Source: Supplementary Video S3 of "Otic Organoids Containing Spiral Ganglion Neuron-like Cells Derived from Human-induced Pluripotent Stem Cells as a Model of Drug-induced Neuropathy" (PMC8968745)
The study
The authors grow otic (inner ear) organoids from human induced pluripotent stem cells (subsequent analyses used line WD39). Neurons resembling spiral ganglion neurons lie on the organoid surface, and the authors use live imaging to examine how these cells respond to drugs.

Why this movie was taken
Videos S3 and S4 are cited together for the experiment with ouabain, a Na/K-ATPase inhibitor (10 µM), and untreated (PBS) controls. The file's caption does not say which condition S3 shows, so it may be either. Neurons carry EGFP under the human synapsin-1 promoter, delivered by AAV5 (green); not every neuron need be labelled. Organoids were over 45 days old. It is a single panel of whole-mount confocal imaging; at each time point a z-stack was converted to one full-focus image. Images were taken hourly: 49 frames, with a printed clock from 0:00 to 48:00 (hours). No scale bar is visible.

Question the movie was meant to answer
Over 48 h in this condition, do the brightness, size and shape of individual labelled neurons change, and if so how and when?

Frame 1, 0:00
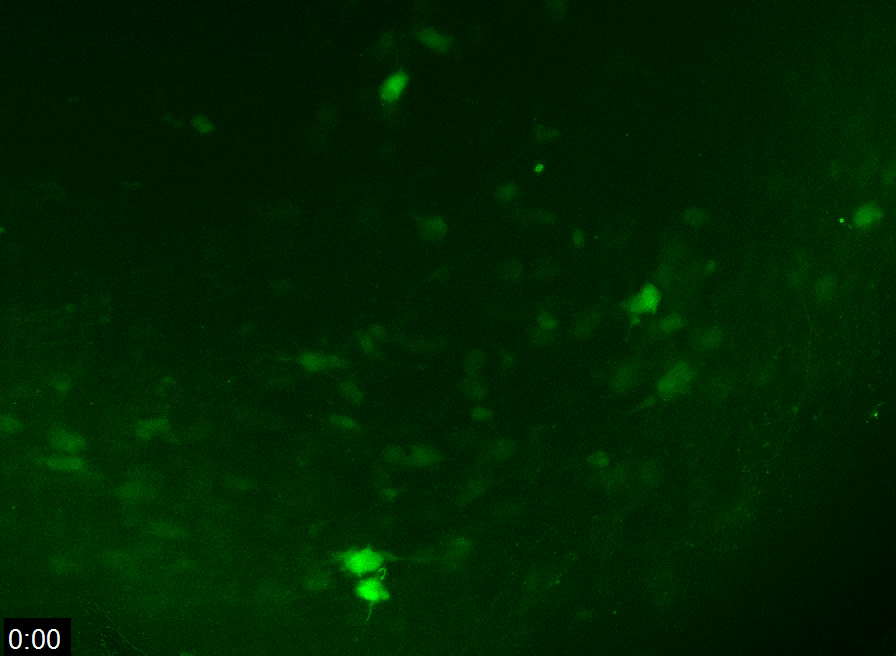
The neurons on the surface of this human otic organoid resemble spiral ganglion neurons, the cells that carry signals from cochlear hair cells to the brainstem. Na/K-ATPase keeps such neurons working by exporting sodium and importing potassium, which sustains the resting potential, calcium extrusion and cell volume. Ouabain blocks the pump, so a treated neuron should depolarise, gain sodium and calcium and lose potassium. It may then swell, shrink or die: in human stromal stem cells ouabain enlarged cells in monolayers but shrank those in 3D spheroids (PMC9953635). A PBS control should avoid this. Which condition this is remains open. EGFP from the synapsin-1 promoter fills the cytoplasm, so it outlines the cell, and its brightness reflects accumulated protein, cell thickness and whether the membrane still holds it in.

At time zero the labelled neurons look largely intact. Two neighbouring somata hold the most EGFP: one tapers into a long process running toward a dim cell, the other sends out a thin neurite, and a fine looped process lies between them. Two more neurons are also bright, one angular with a short process and one a compact oval far from the pair, with two dim neighbours. Dozens of dimmer somata, rounded or spindle-shaped, probably received fewer AAV genomes, have weaker promoter activity or lie deeper. Their faintness therefore need not mean injury. A few small bright specks could be fragments of earlier dead cells, but one frame cannot show that.

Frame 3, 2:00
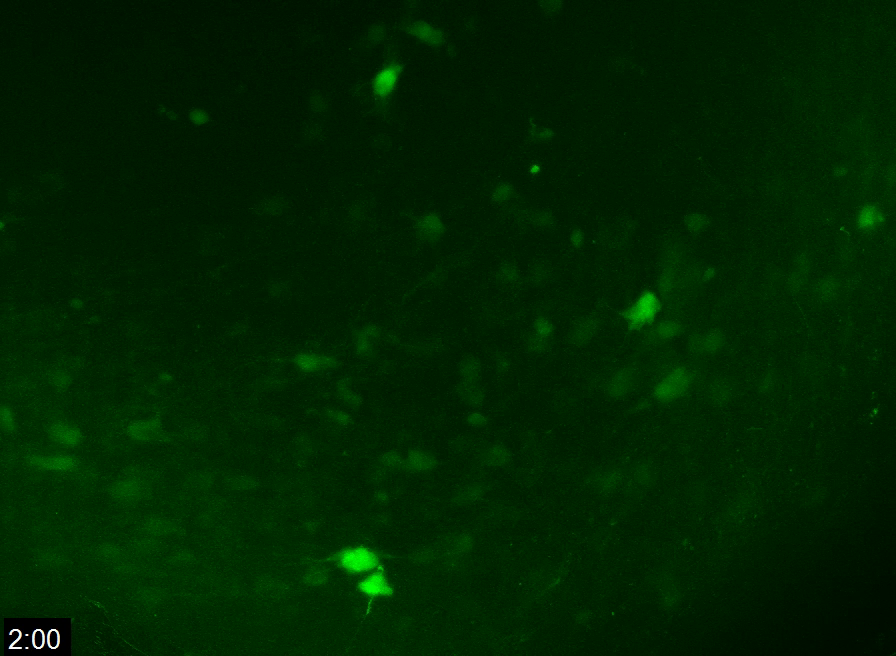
The labelled neurons are still alive enough to reshape themselves, and over these two hours they remodel their edges without any general loss of EGFP. In the bright pair, the lower soma sharpens toward a triangle and slides sideways along its partner without closing on it, while the loop between them shortens to a small knob. Its lower neurite brightens and thickens near the soma, with a faint thin continuation beyond. The upper soma becomes smoother in outline, its process toward the dim cell fades, and fine processes on the opposite side become clearer. The angular neuron extends several short spikes. Such changes probably reflect actin-driven protrusion and retraction, although slight refocusing could alter how much of a thin process is visible.

The upper cell's smoother outline is not swelling, because its area stays within a few percent of the starting value. The lower soma and the compact neuron do not enlarge either. Pump failure with swelling is therefore not evident, and either PBS or an early ouabain stage remains possible.

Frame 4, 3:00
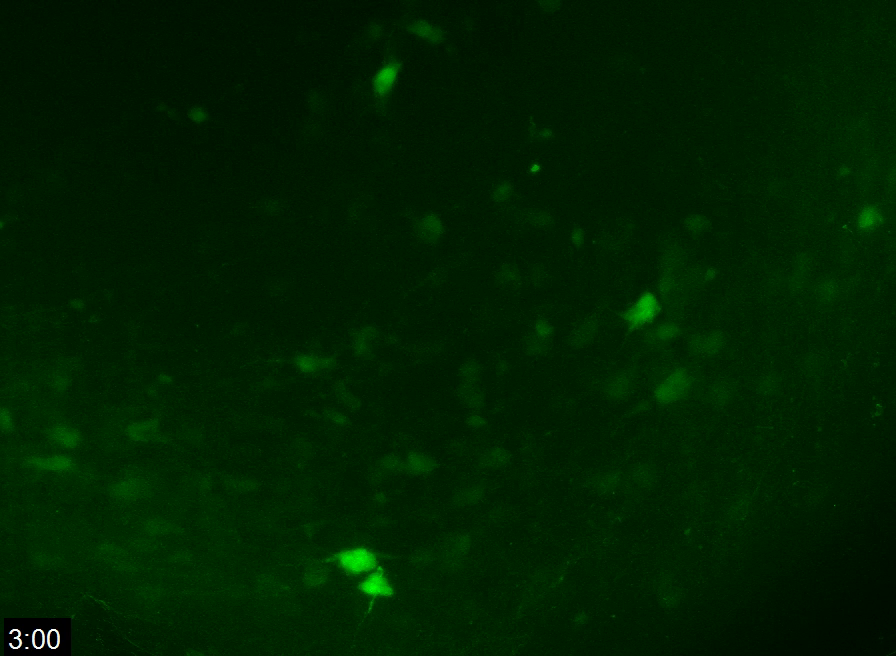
The neurons keep their size and cytoplasmic EGFP through the third hour while their fine processes go on remodelling. The upper soma of the bright pair stays the same size and looks slightly more angular. On the side away from its partner, its fan of fine processes condenses into a single tapered one. The lower soma stays triangular with its small knob, and its neurite now shows as a more continuous thin thread running farther from the cell. That could be extension, or EGFP and focus now revealing a process already there. The angular neuron loses several spikes and keeps a tapered point, so those spikes were probably transient, filopodia-like protrusions.

Many dim somata fade slightly together, but the background darkens too, so bleaching or focus is as likely as EGFP loss. No labelled neuron clearly ruptures or rounds up, so neither PBS nor slow-acting ouabain is excluded.

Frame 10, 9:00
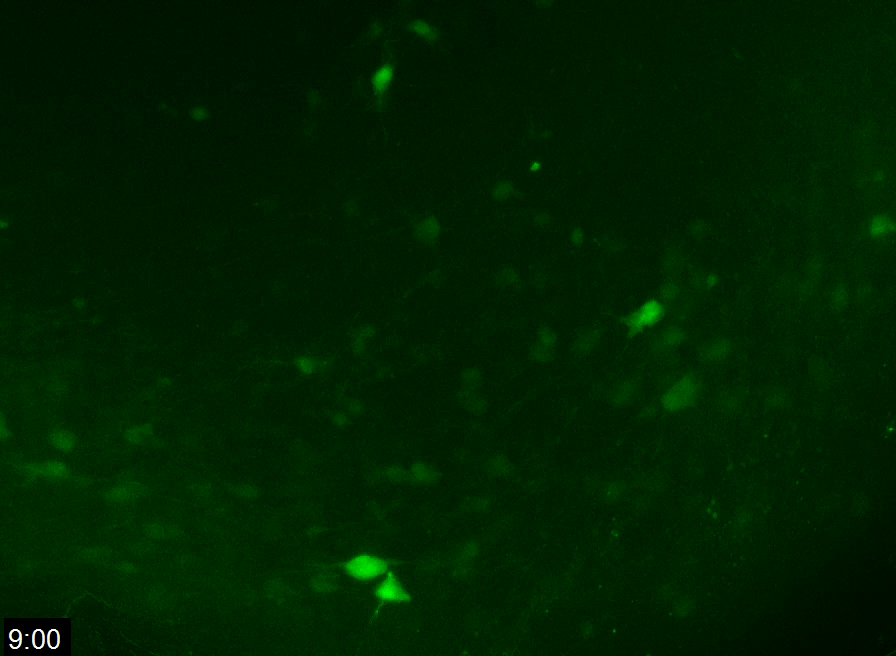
Six hours on, the bright pair still holds its EGFP and is changing shape gradually, but the compact neuron far from it has begun to shrink. That cell's outline is now about a third smaller than at the start, while its peak brightness and the sharpness of its edge hold steady. Simple defocus should dim and blur it, so loss of volume is a real possibility; part of the cell passing beyond the imaged depth is another. It still carries fine processes at both ends.

The upper soma of the pair loses its lumpy outline and becomes a smooth lens with a thin process at each pole. It lengthens without enlarging, which suits cytoskeletal tension along the process axis better than swelling. The lower soma sharpens into a triangle whose apex reaches its partner, while the far part of its neurite becomes harder to see, through retraction, thinning or focus.

The pair shifts together with nearby dim cells, and neurons elsewhere move by different amounts, so the organoid is probably deforming slowly. The angular neuron keeps reshaping its processes, and a small cluster of specks becomes clearer among the dim cells, possibly neurite fragments or debris. One shrinking cell does not decide the condition.

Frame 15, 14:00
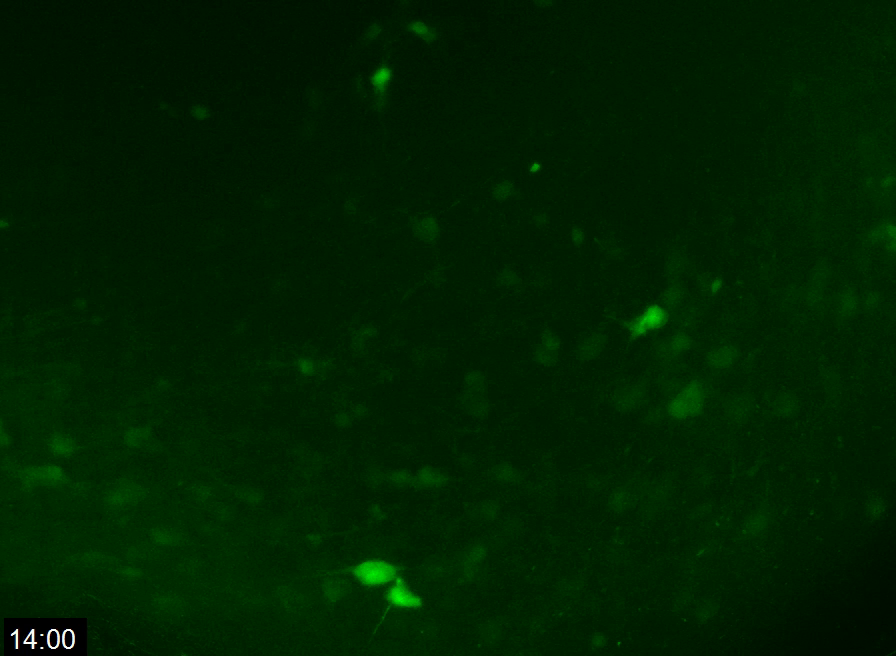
The bright pair still holds its EGFP and size at 14 hours, so its membranes remain closed to protein while its shapes keep changing. The lower cell keeps its triangular outline for most of this interval, then becomes notched and lobed, with its apex reduced to a narrow knob. Its neurite is now a thin, straight thread visible much farther out, so lasting retraction at 9:00 looks unlikely. The straightness suggests tension on an anchored process as the soma drifts, although outgrowth or better focus could contribute. The upper soma stays lens-shaped and unswollen, but its process on the partner's side fades.

The compact neuron goes on shrinking, to about half its starting outline, and becomes rounder. Its peak brightness is almost unchanged, so its membrane has not obviously leaked.

One moderately bright neuron at the edge of the field dims sharply after 11:00 as it drifts outward, and its brightest part crosses the edge, so leaving the field explains much of the loss. The speck cluster I noted at 9:00 disperses, which suits loose debris. Isolated changes are not a coordinated collapse, and the condition stays undecided.

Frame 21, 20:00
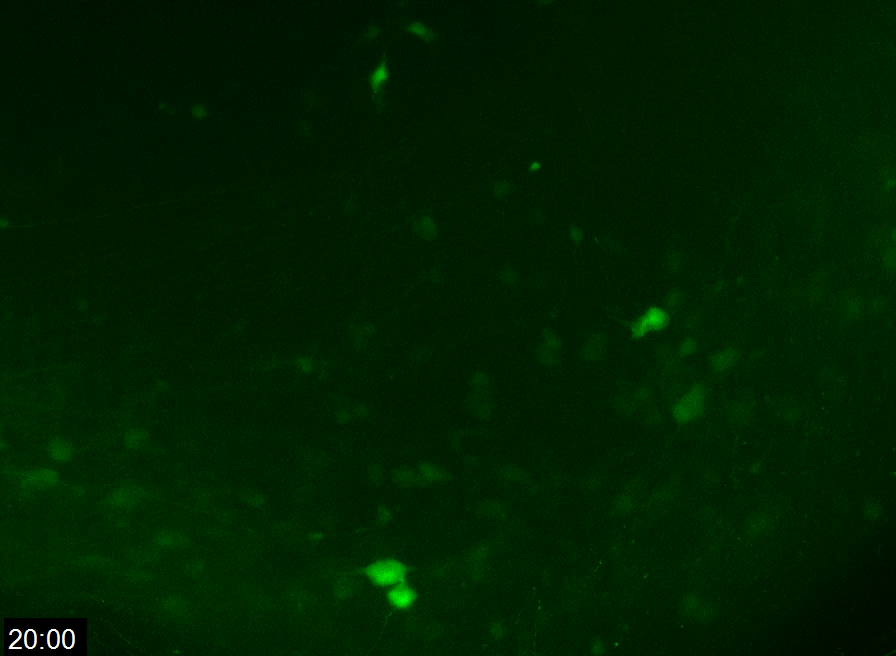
The lower neuron of the bright pair now rounds up while keeping its EGFP, so it has changed shape without an obvious breach in its membrane. It stays lobed until about 17:00, then draws in the lobe on the side away from its partner and is nearly round by 19:00. Its outline contracts by about 15% and it shines brighter at the centre while its total EGFP is unchanged. The cell has therefore probably become thicker as well as rounder, as lost adhesion or actomyosin contraction would produce, rather than swelling. Its soma is also drawn back toward its partner. Its neurite remains but becomes fainter and slightly bent, perhaps as tension slackens or the process thins. The upper soma keeps its size and polar tapers and becomes a little less elongated.

The compact neuron far from the pair narrows into a spindle and now covers less than half its starting area, still nearly as bright at its peak. A small bright body beside the angular neuron fades away, mostly between 17:00 and 20:00, through EGFP loss or focus. A long, thin neurite becomes faintly traceable along its whole length in another part of the field, so it was probably already there. Rounding and shrinkage could be ouabain injury, but they occur in single cells, and ordinary remodelling or stress under PBS remains possible.

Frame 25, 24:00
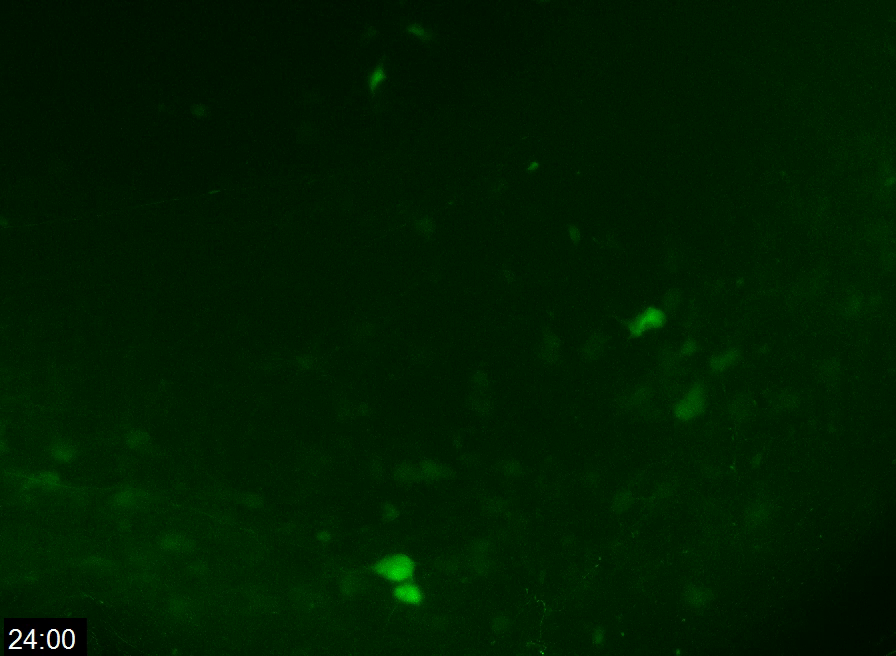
The lower neuron of the pair comes back out of its rounded state, so that rounding was reversible in shape and is now weaker evidence for early ouabain injury. It elongates over several hours into an angular oval, but does not regain its earlier outline area. Its neurite weakens by about half and is only just traceable. By 23:00 its total EGFP has slipped by roughly a tenth while its partner's holds steady, so uniform bleaching alone does not explain it. The upper neuron draws in its taper on one side and becomes a teardrop. Its area changes little, which suits cytoskeletal remodelling or shifting tension better than osmotic swelling.

The compact neuron, its dim neighbours and other dim cells in that half of the organoid fade much more than cells near the pair or the angular neuron. A thin neurite running through the same region meanwhile becomes clearer. Loss of somata with gain of neurites suggests that the tissue there is moving relative to the imaged depth, though local EGFP loss could contribute.

Fine, beaded threads also become clearer beyond the pair, mostly by 23:00 to 24:00. These may be thin neurites with varicosities; beading can also mark axonal injury, but no intact neurite is seen breaking up here. The whole image dims at 24:00, so the extra drop in the bright somata at that hour says little. The condition remains undecided.

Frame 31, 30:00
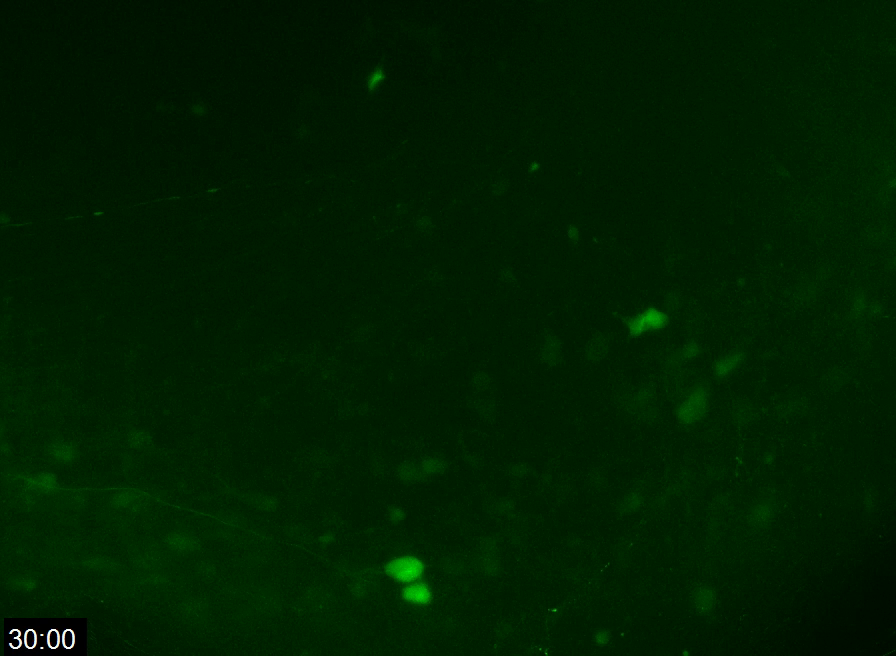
The lower neuron of the pair loses its early neurite from view while other long, thin neurites persist, so processes are not degenerating together. That neurite is still traceable at 26:00, barely at 27:00 and no longer from 28:00, through retraction, thinning or focus. Its soma becomes blockier without enlarging. A different fine thread becomes traceable from far beyond the pair, past dim cells, mostly by 26:00 to 28:00. It meets the upper cell's polar process, but by 28:00 to 29:00 a faint branch also continues beneath that process toward the gap between the cells. It may therefore belong to the upper cell, to the lower one or to neither. The upper soma blunts slightly, and both cells drift away from the thread's far end, fitting slow tissue movement.

A separate neurite shows two bright beads, the second appearing at 25:00, that stay in place for hours along a continuous thread. That suits stable varicosities better than fragmentation, though early axonal stress remains possible. The two dim neighbours of the compact neuron fade almost completely by 28:00 to 30:00, through EGFP loss or movement out of depth, while that smaller, narrower neuron persists. Survival of the main somata at 30 hours favours PBS modestly, without excluding slow ouabain injury.

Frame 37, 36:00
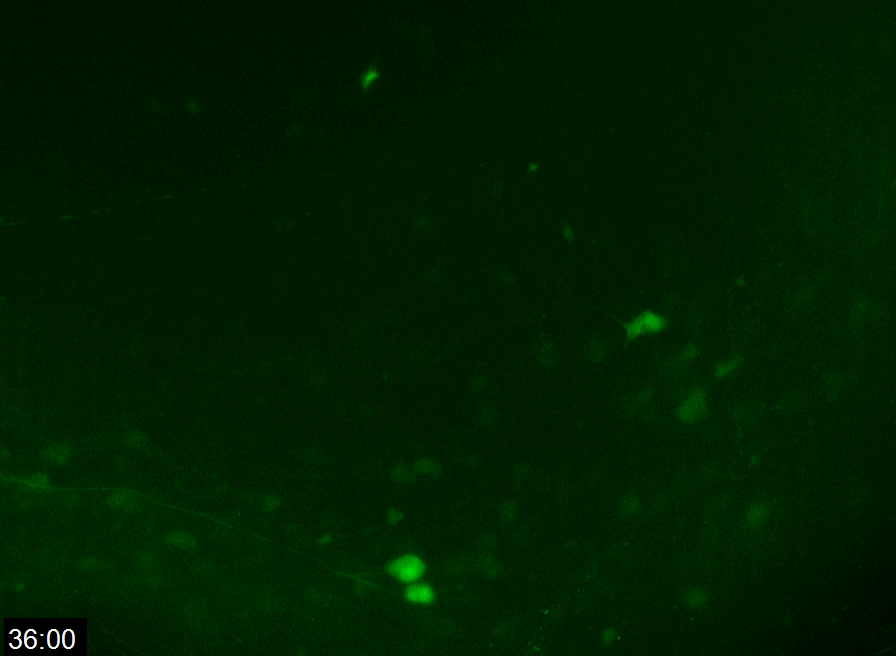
The neurons still hold their somatic EGFP at 36 hours, but the beads along their thin neurites become less distinct. On the far neurite, the two bright beads fade over several hours while the thread stays traceable and smaller beads show at other points along it. Beads beyond the bright pair fade too. This makes stable varicosities less certain than I suggested at 30:00; their contents may have redistributed, the neurites may be thinning, or focus may have shifted.

The upper soma of the pair shortens into a rounder teardrop with one pointed pole, and its outline becomes slightly smaller rather than fuller. Its partner stays compact and blocky. The long neurite nearby brightens near the pair and now aims clearly below the upper soma's pole, toward the gap between the cells, so it probably runs to the lower cell or passes by. The angular neuron keeps its body and sharpens the processes on one side, suggesting continued cytoskeletal remodelling.

The compact neuron stays at about a third of its starting outline but becomes brighter, which a cell steadily leaking EGFP would not do; further condensation or a return toward the imaged depth could explain it. Without coordinated EGFP loss, PBS remains modestly favoured.

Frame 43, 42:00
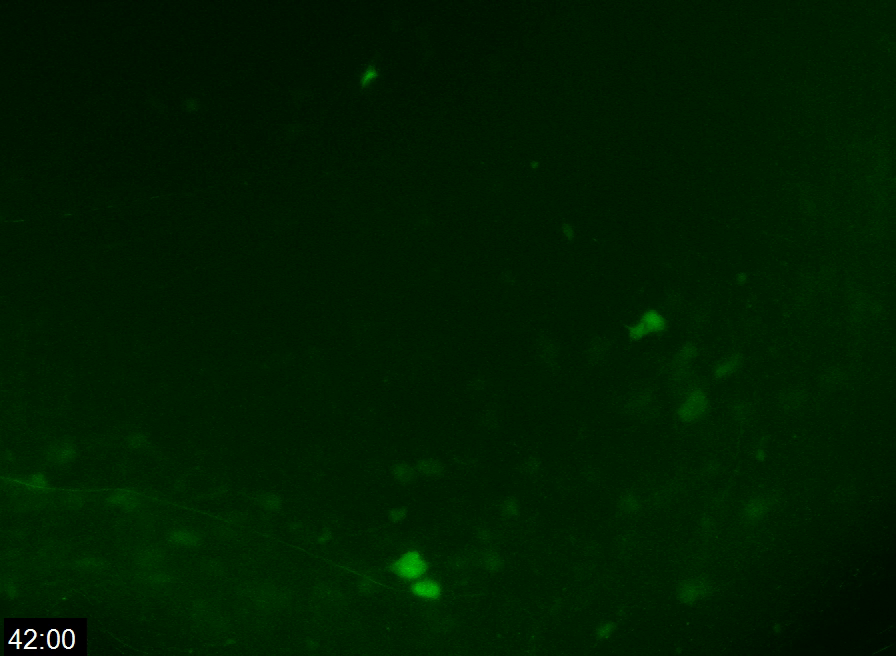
The lower neuron of the bright pair now lies on a long, intact neurite, and a second thin process becomes visible at its opposite pole. The thread that aimed at the gap at 36:00 runs almost unbroken to this cell's facing pole, mostly by 38:00 to 41:00. The opposite process becomes clear at 40:00 to 41:00 and continues roughly along the same course. The two are probably this cell's own axon-like processes, newly filled or newly in view, but a single neurite passing under the soma would look much the same. The soma changes from a block to an oval stretched toward the thread, as tension along the process would produce. The upper soma becomes angular, with a new blunt corner, rather than swelling.

The angular neuron draws in its fine spikes and shortens into a knobbed body, probably by cytoskeletal retraction. The far neurite stays traceable as a faint, beaded line, so it has not broken down. The compact neuron brightens further until 41:00, then dims at 42:00. The whole image darkens at that hour, but this cell loses more than the pair does, so something local may be starting. PBS remains modestly favoured.

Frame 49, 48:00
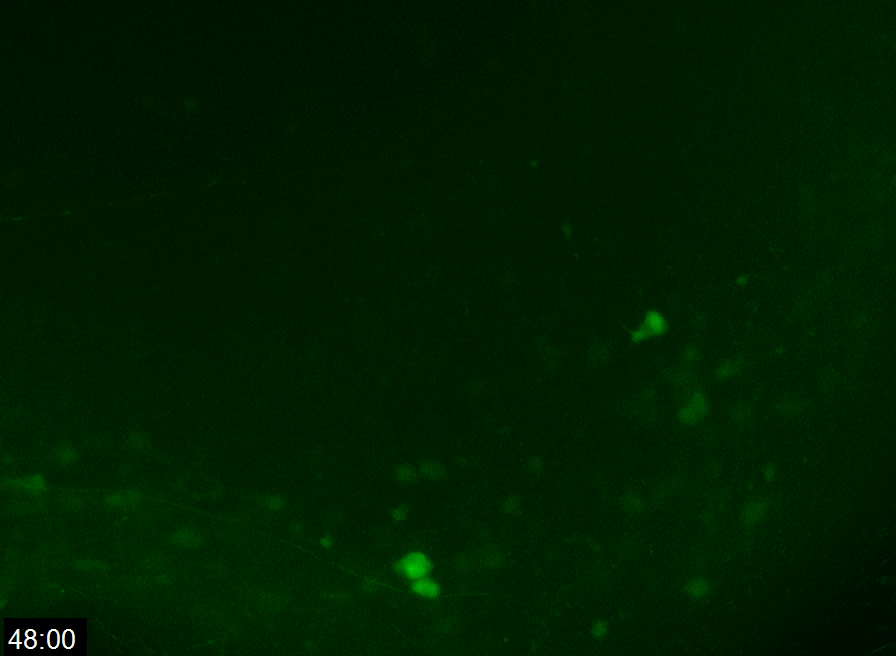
The compact neuron loses its detectable EGFP while the other main somata survive to 48 hours. Already shrunk to about a third of its starting outline, it dims further at 43:00, is a faint streak at 44:00, shows at 45:00 only as a dim remnant displaced by more than its own length, and is gone by 46:00. Shrinkage followed by detachment would fit an apoptotic-like death, but tissue movement carrying it out of depth would look similar. I see no swelling or shower of fragments.

The lower neuron of the pair keeps its long neurite, and the process at its opposite pole becomes stronger and longer, clearest at 45:00 to 47:00. If both belong to it, the cell has the bipolar form described for spiral ganglion-like neurons from human otic organoids (PMC12775872). The upper soma rounds modestly and closes against its partner without enlarging. The angular neuron keeps its body and tapered process. The far neurite persists with faint beads.

Overall, shapes change individually, one cell shrinks and is lost and some fade, but there is no coordinated collapse. The lack of swelling alone says little, since ouabain can shrink cells in 3D culture (PMC9953635). Survival of the pair and the angular neuron keeps PBS favoured, not proven.

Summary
Neurons like these depend on Na/K-ATPase for ion gradients and volume control. Synapsin-driven EGFP fills the cytoplasm, so it reports shape and whether the membrane still retains protein. In this movie the bright pair and the angular neuron keep detectable EGFP for 48 h while remodelling individually. The pair's upper soma changes from ragged (0:00) to lens-shaped (9:00), then teardrop-shaped (24:00 to 36:00) and rounder (48:00). The lower one goes from triangular (9:00) to nearly round (19:00 to 20:00), re-elongates by 24:00 and becomes oval by 42:00. Its early neurite weakens from 20:00 and is lost from view by 28:00. A long thread later becomes traceable to it (38:00 to 41:00), and a process at the opposite pole shows from 40:00 to 41:00. Actomyosin, changing adhesion and tissue tension probably drive these changes. The compact neuron shrinks steadily from the first hours, to half its outline by 14:00 and about 30% by 36:00, then fades from 42:00 and disappears by 46:00. Many dim somata also fade, most in that neuron's half of the organoid between about 21:00 and 30:00.

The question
The movie answers this partly. Shape changes from the first hours onward, differently in each neuron (0:00, 9:00, 20:00, 48:00). Size falls rather than rises: by 48 h the outline is about 15% smaller in the upper soma and about 20% smaller in the lower, mostly during its rounding, and the compact neuron loses about 70%. Brightness declines unevenly. By 46:00 total EGFP is down by roughly 40% in the upper soma and 55% in the lower, and between 12:00 and 28:00 only the lower declines, so uniform bleaching is not the whole cause. Abrupt dips at 24:00, 42:00 to 44:00 and 47:00 affect the whole image and are not cell responses. Flattened z-stacks cannot separate leakage, bleaching and depth, or give true volume. The condition remains unproven. In the companion Video S4, labelled signal falls far more: from 6:00 to 48:00 it drops to about 9% of its value, against about 40% here. Its caption names no condition either, but if one of the two is ouabain, S3 is the likelier PBS control. Micromolar ouabain kills several human cell types within a day (PMC7498651), so survival here points the same way. Absence of swelling does not, because ouabain can shrink cells in 3D spheroids (PMC9953635).

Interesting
First, the lower neuron seems to replace its early neurite with processes at opposite poles (20:00 versus 48:00). This could be maturation toward a bipolar form, existing processes coming into view, or another cell's neurite passing beneath it. Confidence that the visible arrangement changed is high, and that it is new growth low. Sparse membrane labelling with retained z-stacks would test it.

Second, the compact neuron shrinks for about 36 h with a sharp edge, and for the first 21 h with almost constant peak brightness, then brightens again before vanishing. Slow volume loss ending in death would fit, as would gradual passage out of the imaged depth, which the fading of nearby somata supports. Confidence in the smaller outline is high, in death low. A caspase reporter, a membrane-impermeant dye and a constitutive second fluorophore would separate these.

Third, the lower neuron's rounding reverses in shape within hours (17:00 to 24:00), but the cell stays smaller in outline and then loses EGFP faster than its partner. This suggests transient contraction or lost adhesion rather than committed death. Confidence in the shape reversal is high, in mechanism low. Actin and calcium reporters, with myosin inhibition and volume measurements, could test it.

